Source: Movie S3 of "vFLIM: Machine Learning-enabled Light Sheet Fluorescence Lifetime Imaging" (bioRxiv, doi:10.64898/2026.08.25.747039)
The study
The authors build a light sheet microscope that measures fluorescence lifetime (how long a fluorophore stays excited before emitting) in 3D over time, with a machine learning model that computes the lifetime at each voxel. They test it on beads, zebrafish larvae and Drosophila embryos.

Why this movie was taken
It is the live, time-lapse test of separating spectrally overlapping signals by lifetime. It shows the head (hindbrain region) of a live zebrafish larva, 4 days post fertilization, immobilised with α-bungarotoxin and mounted in agarose. Macrophages express EGFP (mpeg1:EGFP); tissue autofluorescence, including from the skin, is detected in the same green channel (488 nm excitation). There is one panel, a 3D rendering in a box. Hue gives lifetime, from cyan (0 ns) to pink (2.5 ns); brightness gives summed intensity. The volume is about 211 x 211 x 120 µm (61 planes, 2 µm apart), taken every 30 s for about 3 h. Clock in h:mm:ss; scale bar 30 µm.

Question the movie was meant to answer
Can lifetime distinguish macrophages from tissue autofluorescence in a live larva, and what do the cells and the two signals do during hours of repeated imaging?

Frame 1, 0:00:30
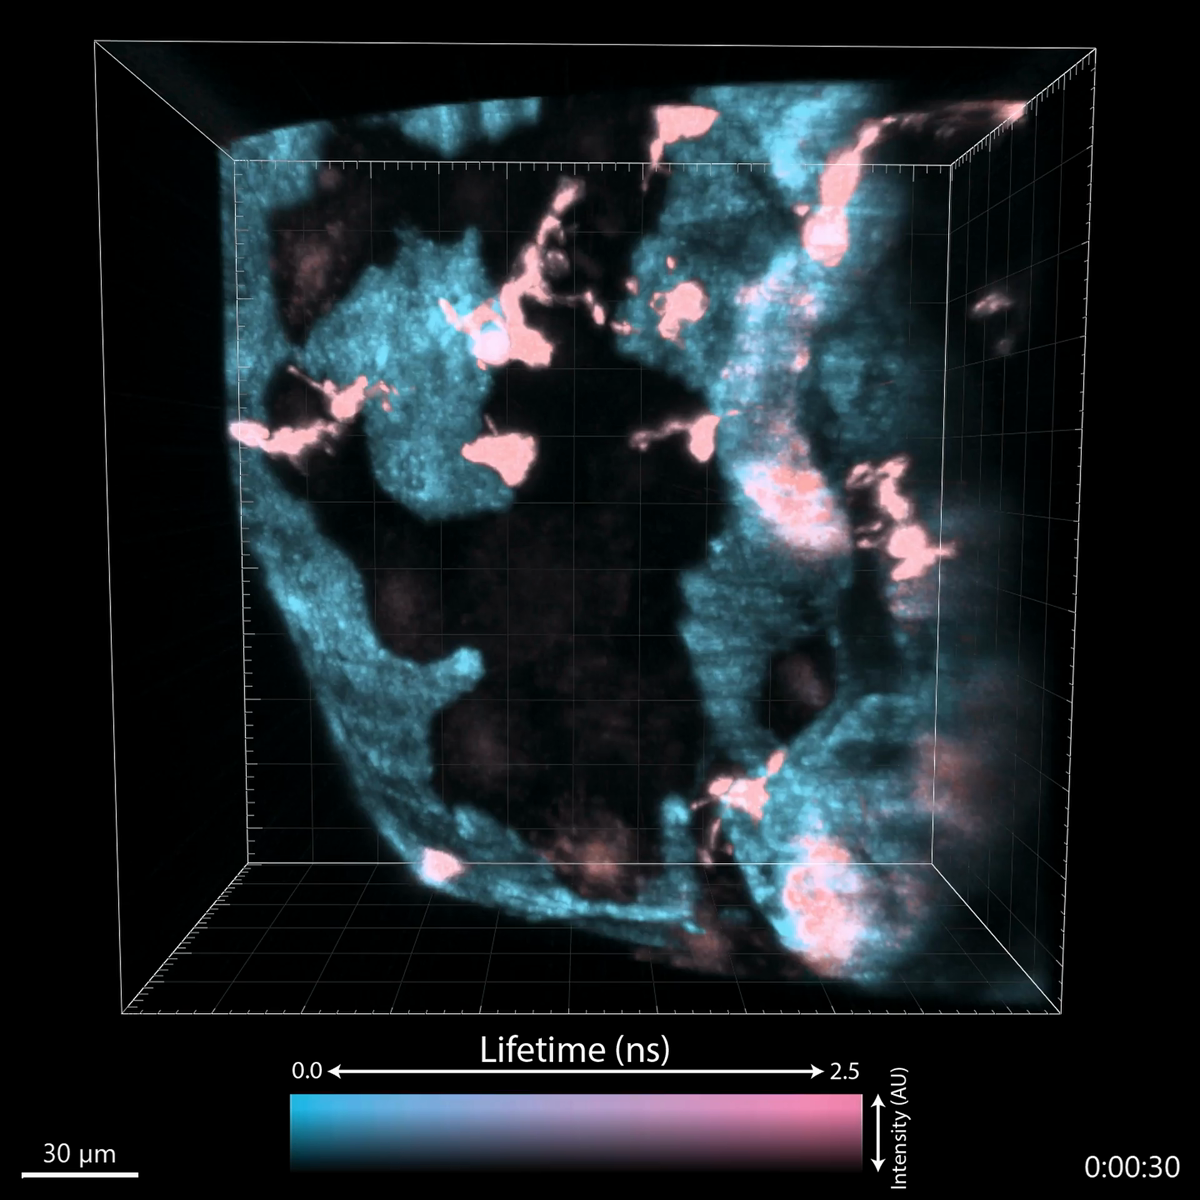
The system is the living head of a 4-day larva, where macrophages patrol skin and brain by extending and retracting processes, crawling through tissue and engulfing debris. Here mpeg1-driven EGFP marks them. The promoter also labels microglia, so deeper positive cells near the hindbrain could be either. EGFP typically decays over roughly 2-2.6 ns, whereas the autofluorescent tissue sharing its channel decays much faster, so lifetime should separate cells that emission wavelength cannot.

At the start that separation already holds: about a dozen compact or branched long-lifetime cells stand out against broad short-lifetime sheets that follow the curved head surface. The sheets have lobed, finger-like margins and dark gaps, and one isolated patch spans about 50-70 µm; this suggests spread pigment cells within the skin, though no marker confirms it. The macrophages vary in posture. One reaches some 45 µm along a beaded, forked arm, another is a compact body about 20 µm wide, and a third carries a rounded hollow, possibly a phagosome. Intermediate values where the signals coincide probably reflect mixed photons from overlapping structures, and the faint long-lifetime haze need not be macrophages.

A single time point cannot show which cells are migrating; the coming hours test their motility and the stability of both signals.

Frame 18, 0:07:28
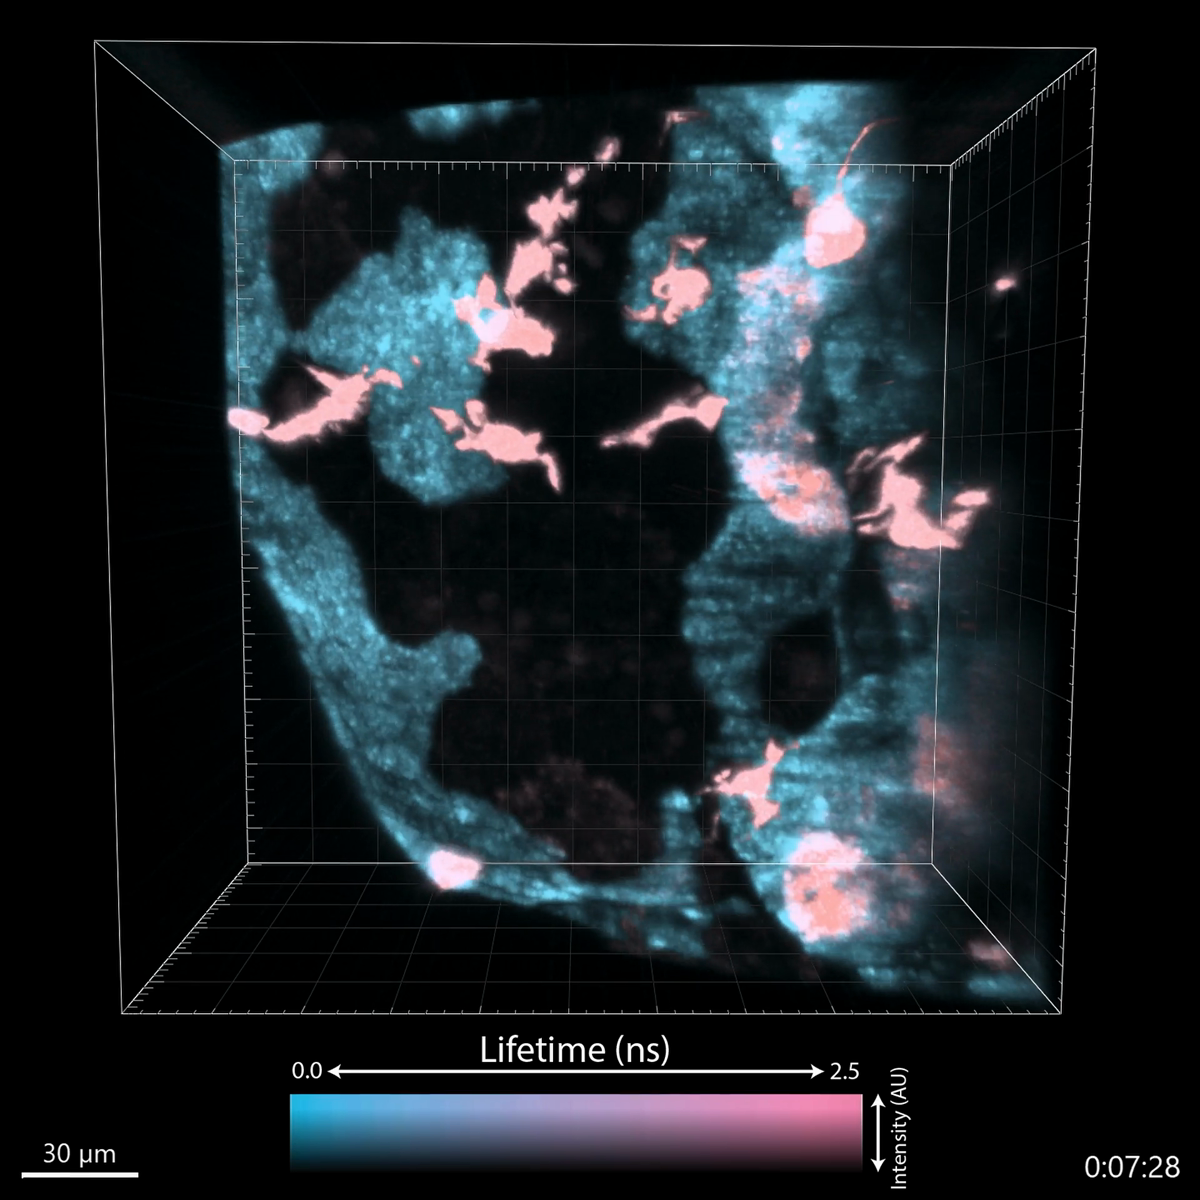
The macrophages are remodelling actively while staying near their starting positions, which fits local surveillance more than long-distance migration so far. The compact cell beside the isolated short-lifetime patch had no long processes for the first three minutes, then pushed out a thin arm of about 10 µm on one side and a lobed front on the other. Actin polymerization probably drives this. Near the upper edge, another cell's thick arm briefly swelled, then thinned to a tether as its body rounded and enlarged; cytoplasm probably flowed into the body, although a second overlapping cell could have left the volume. The forked cell lost its side branch as signal shifted outward along its main arm, now joined to the base only narrowly, so my earlier single cell may be two.

The short-lifetime sheets keep their shapes apart from a few micrometres of shared drift, so they behave as fixed tissue. Lifetime thus keeps the motile cells distinct even as they change shape.

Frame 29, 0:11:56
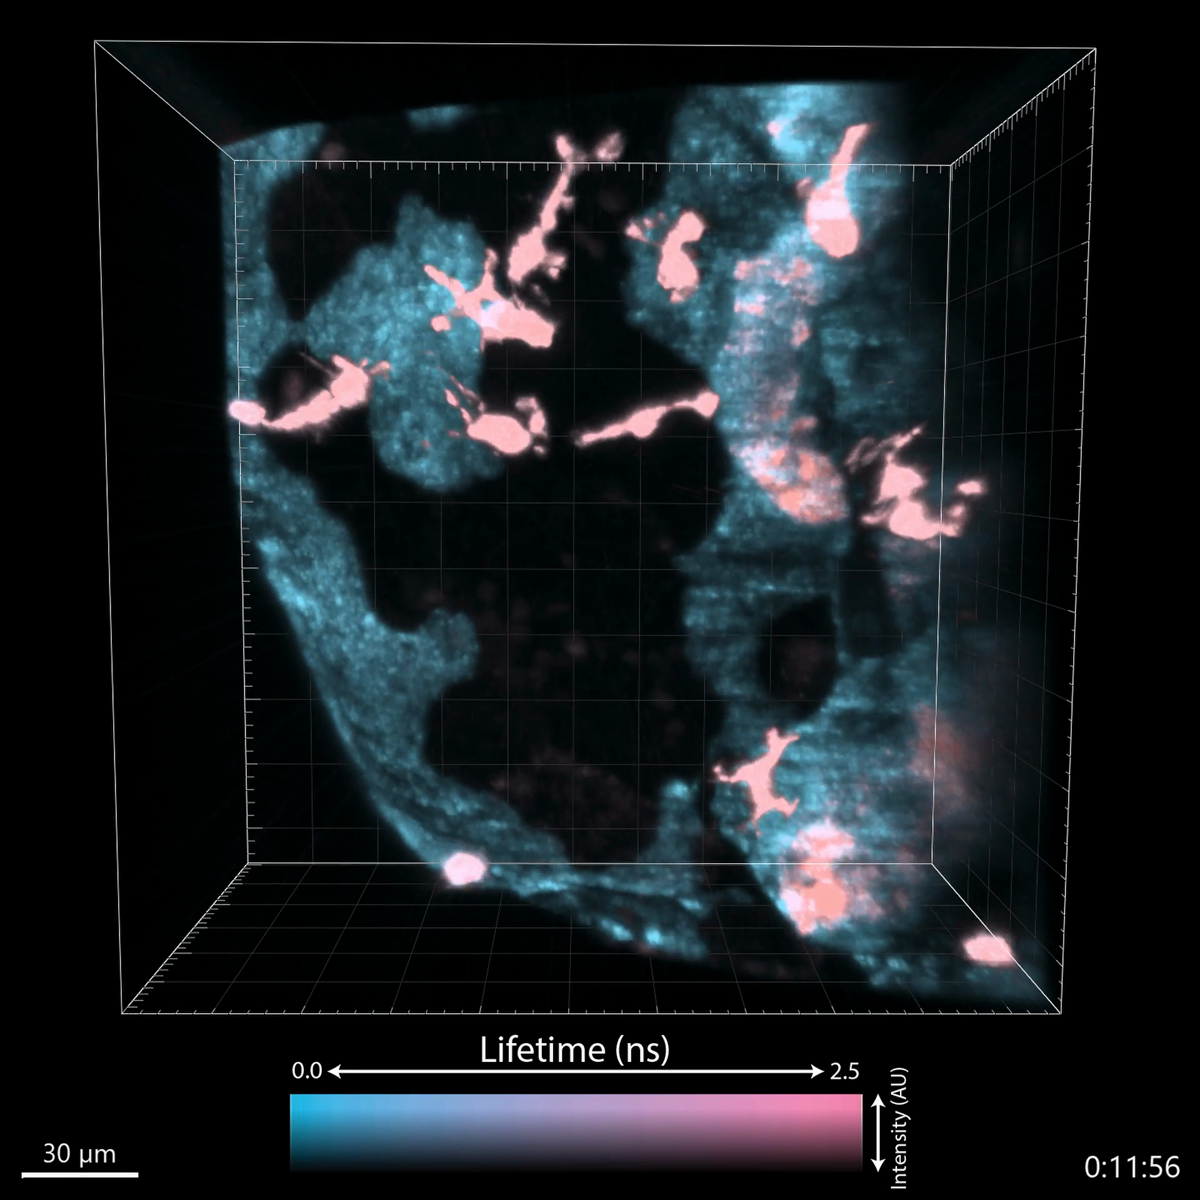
The macrophages keep redistributing their cytoplasm between body and arms, still without clear long-distance travel. Near the upper edge, the tether thickened again to about 6 µm as the rounded body shrank. This reversal favours one cell moving its contents back and forth over my idea of a second cell leaving. The forked arm's separated masses merged, then stretched into one continuous arm with a split tip, but a dark gap now divides its lower end from the star-shaped base, which supports two neighbouring cells.

Elsewhere, the star-shaped cell spread branched arms over the isolated patch, while its lower neighbour pulled in a trailing process, rounded up and formed a hooked protrusion. The hollow cell's cavity closed as its body elongated; a phagosome can shrink, but the hollow may simply have been a gap between folded processes. A compact cell about 12 µm across brightened at the far lower margin, probably entering the volume.

The short-lifetime sheets keep their shapes, again behaving as fixed tissue.

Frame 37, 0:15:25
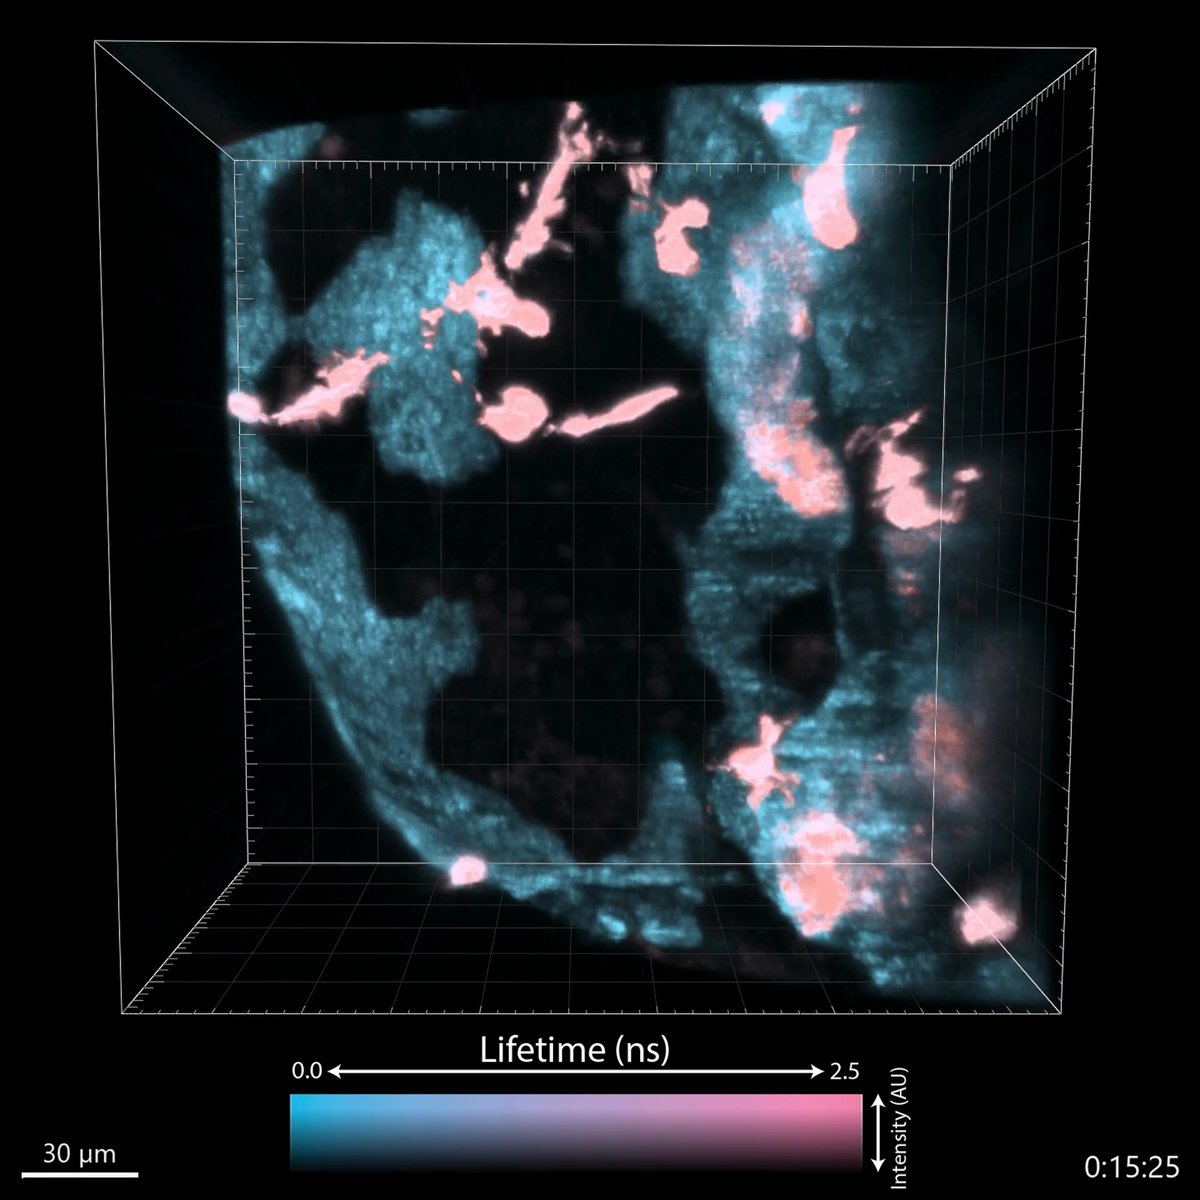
Some macrophages now move their whole bodies several micrometres, adding slow crawling to the shape changes seen before. The clearest is the elongated cell: its far tip pulled back about 10 µm from the sheet edge, mostly in the last 90 seconds, while its near tip advanced about 6 µm. Front extension with rear withdrawal suggests crawling, probably driven by actin at the front and actomyosin contraction behind.

Its neighbour folded its hooked protrusion back into the body, compacted and shifted toward it. The two now almost touch, but chance meeting is as plausible as attraction.

On the isolated patch, both nearby macrophages withdrew arms, leaving beaded strands that are either retraction remnants or processes too thin to resolve. The star-shaped cell drew in its arms and thickened, whereas the forked cell narrowed its base and lengthened its arm. The far-margin cell moved inward about 8 µm and spread a ruffled outline, supporting its entry into the volume.

The short-lifetime sheets mostly share a slight drift, so they do not explain these movements.

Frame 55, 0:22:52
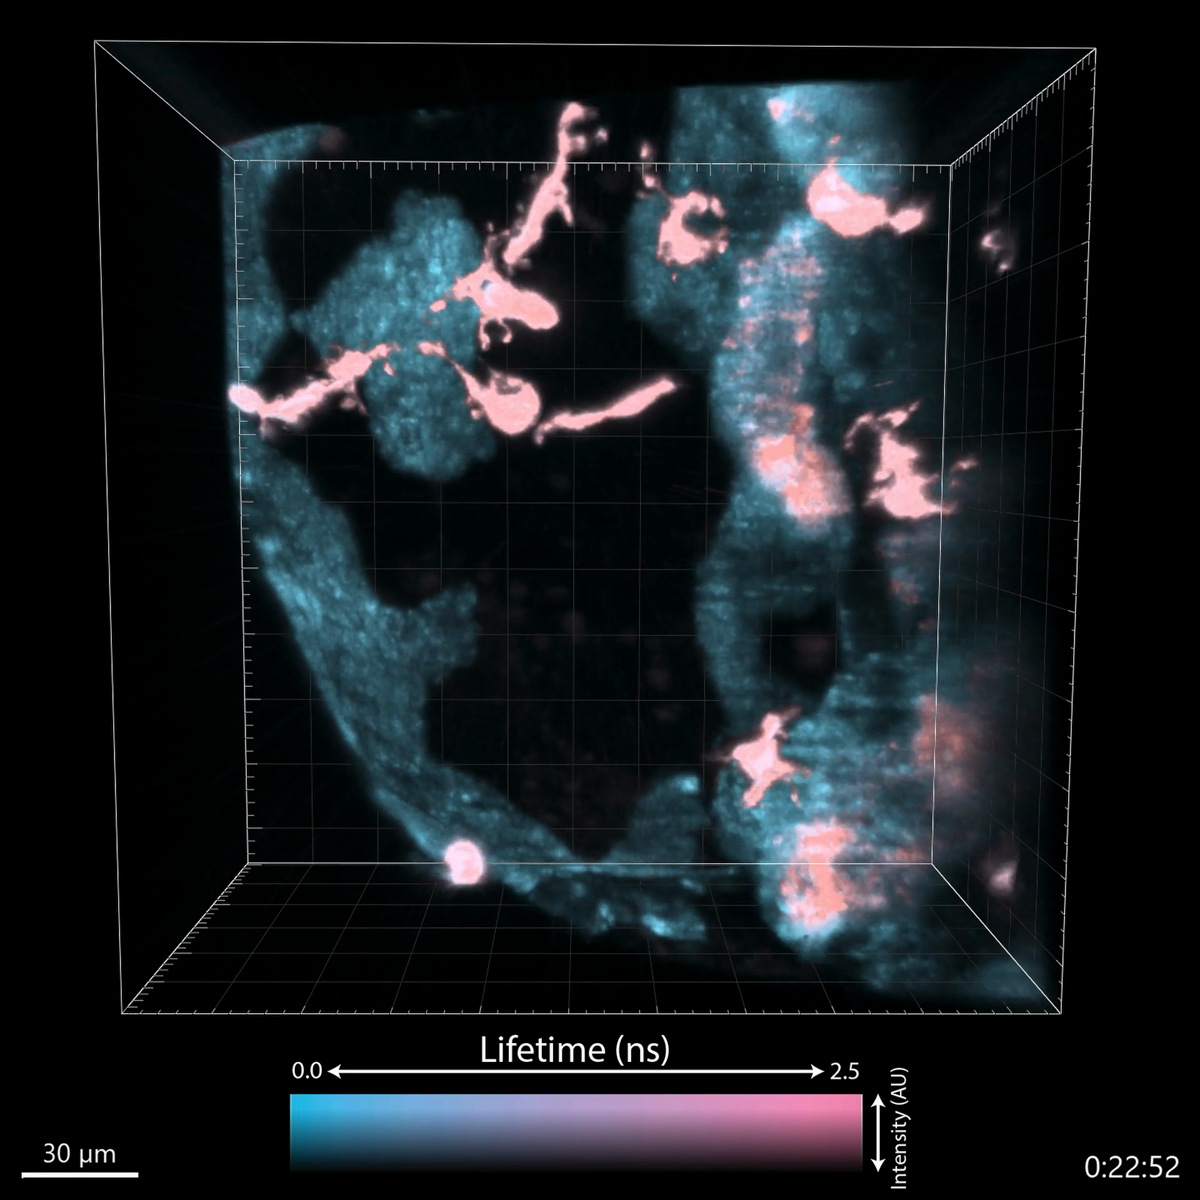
The macrophages are now re-aiming their processes more than crawling. A cell over the broad short-lifetime sheet near the upper edge withdrew its arm, rounded up, then extended a bulb-tipped process roughly at right angles. Probably the actin-rich front collapsed and reformed on another side.

Beside the isolated patch, the rounded neighbour of the elongated cell became teardrop-shaped within about a minute and sent a thin arm some 20 µm back across the patch. Its path follows the earlier beads, favouring a persistent thin process there. The elongated cell barely moved, so its crawl was a brief burst.

The cell that was hollow at the start curled into a ring around a small dark space, either a phagocytic cup or merely folded arms. The far-margin cell shrank steadily, probably leaving the volume again.

The short-lifetime sheets mostly hold their form, but one finger-like lobe broadened and tilted, so my "fixed tissue" was slightly too strict. They have also dimmed by about a fifth since the start, perhaps an early sign of bleaching.

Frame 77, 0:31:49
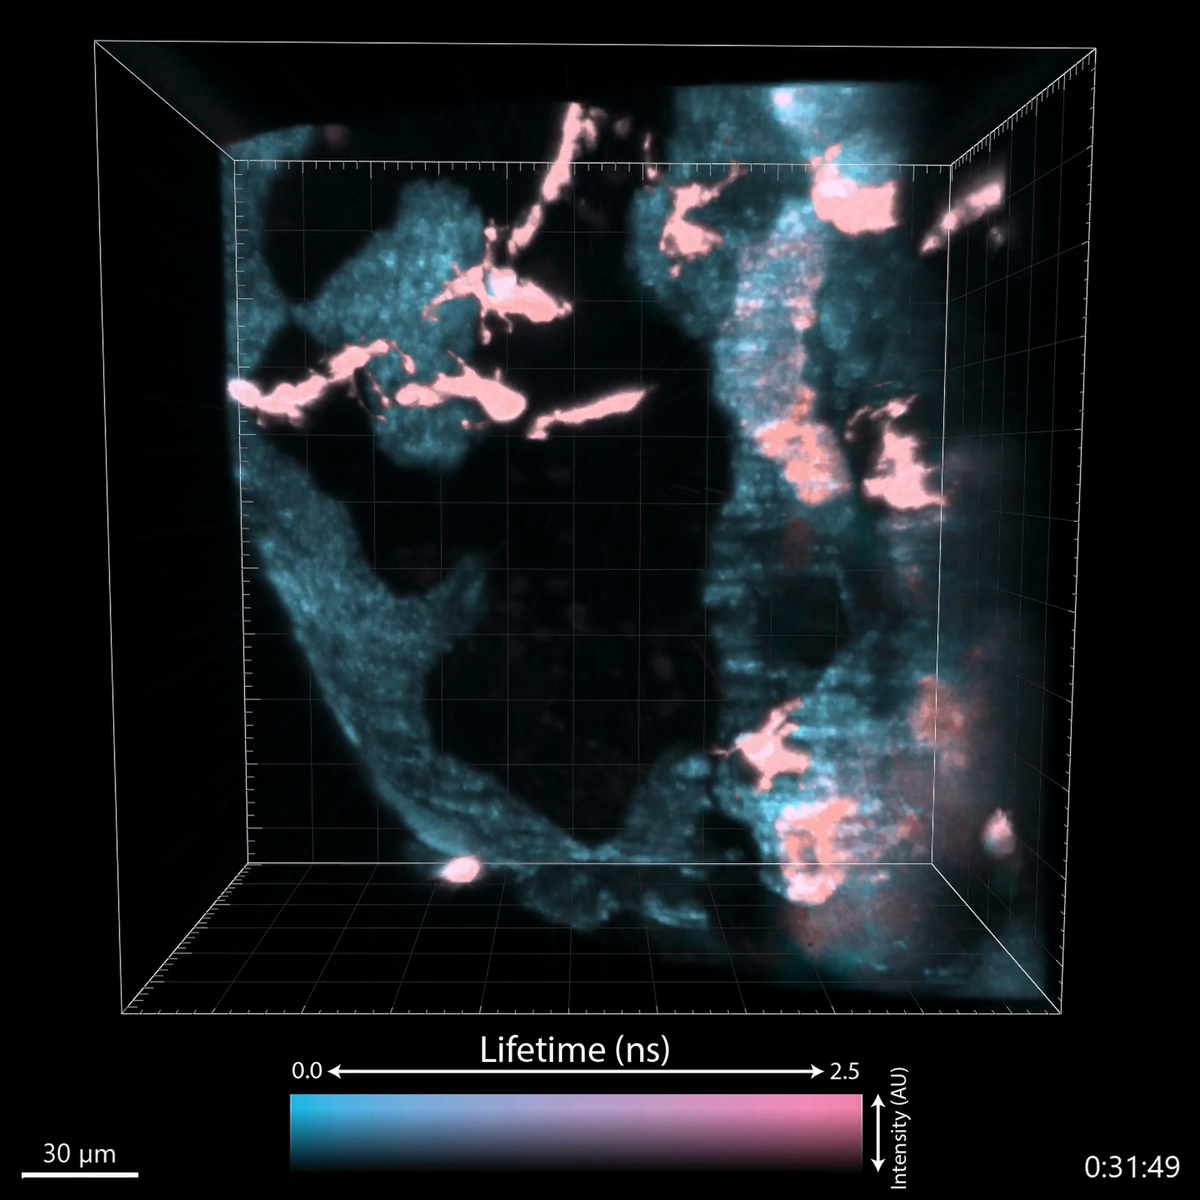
The macrophages appear to scout with thin processes before committing more cytoplasm to them. The teardrop cell kept a fine, beaded process over the isolated patch for several minutes; then, mostly in the last 90 seconds, the process thickened into a broad lobe while the rounded body flattened into a spindle. Cytoplasm probably streamed forward, driven by rear contraction, though a process rising into view could contribute.

The ring-shaped cell opened within about two minutes and branched without leaving a visible vacuole, which favours folded arms over my phagocytic cup. The bulb-tipped cell retracted its process, sent one out at a new angle, then became blocky, again re-aiming rather than travelling. At the far upper margin, fragments gave way to an elongated cell about 20 µm long, probably crawling into the volume.

The short-lifetime sheets drifted slightly and their fingers narrowed or changed outline, consistent with slow pigment-cell remodelling or tissue tilt. The two lifetimes remain distinct.

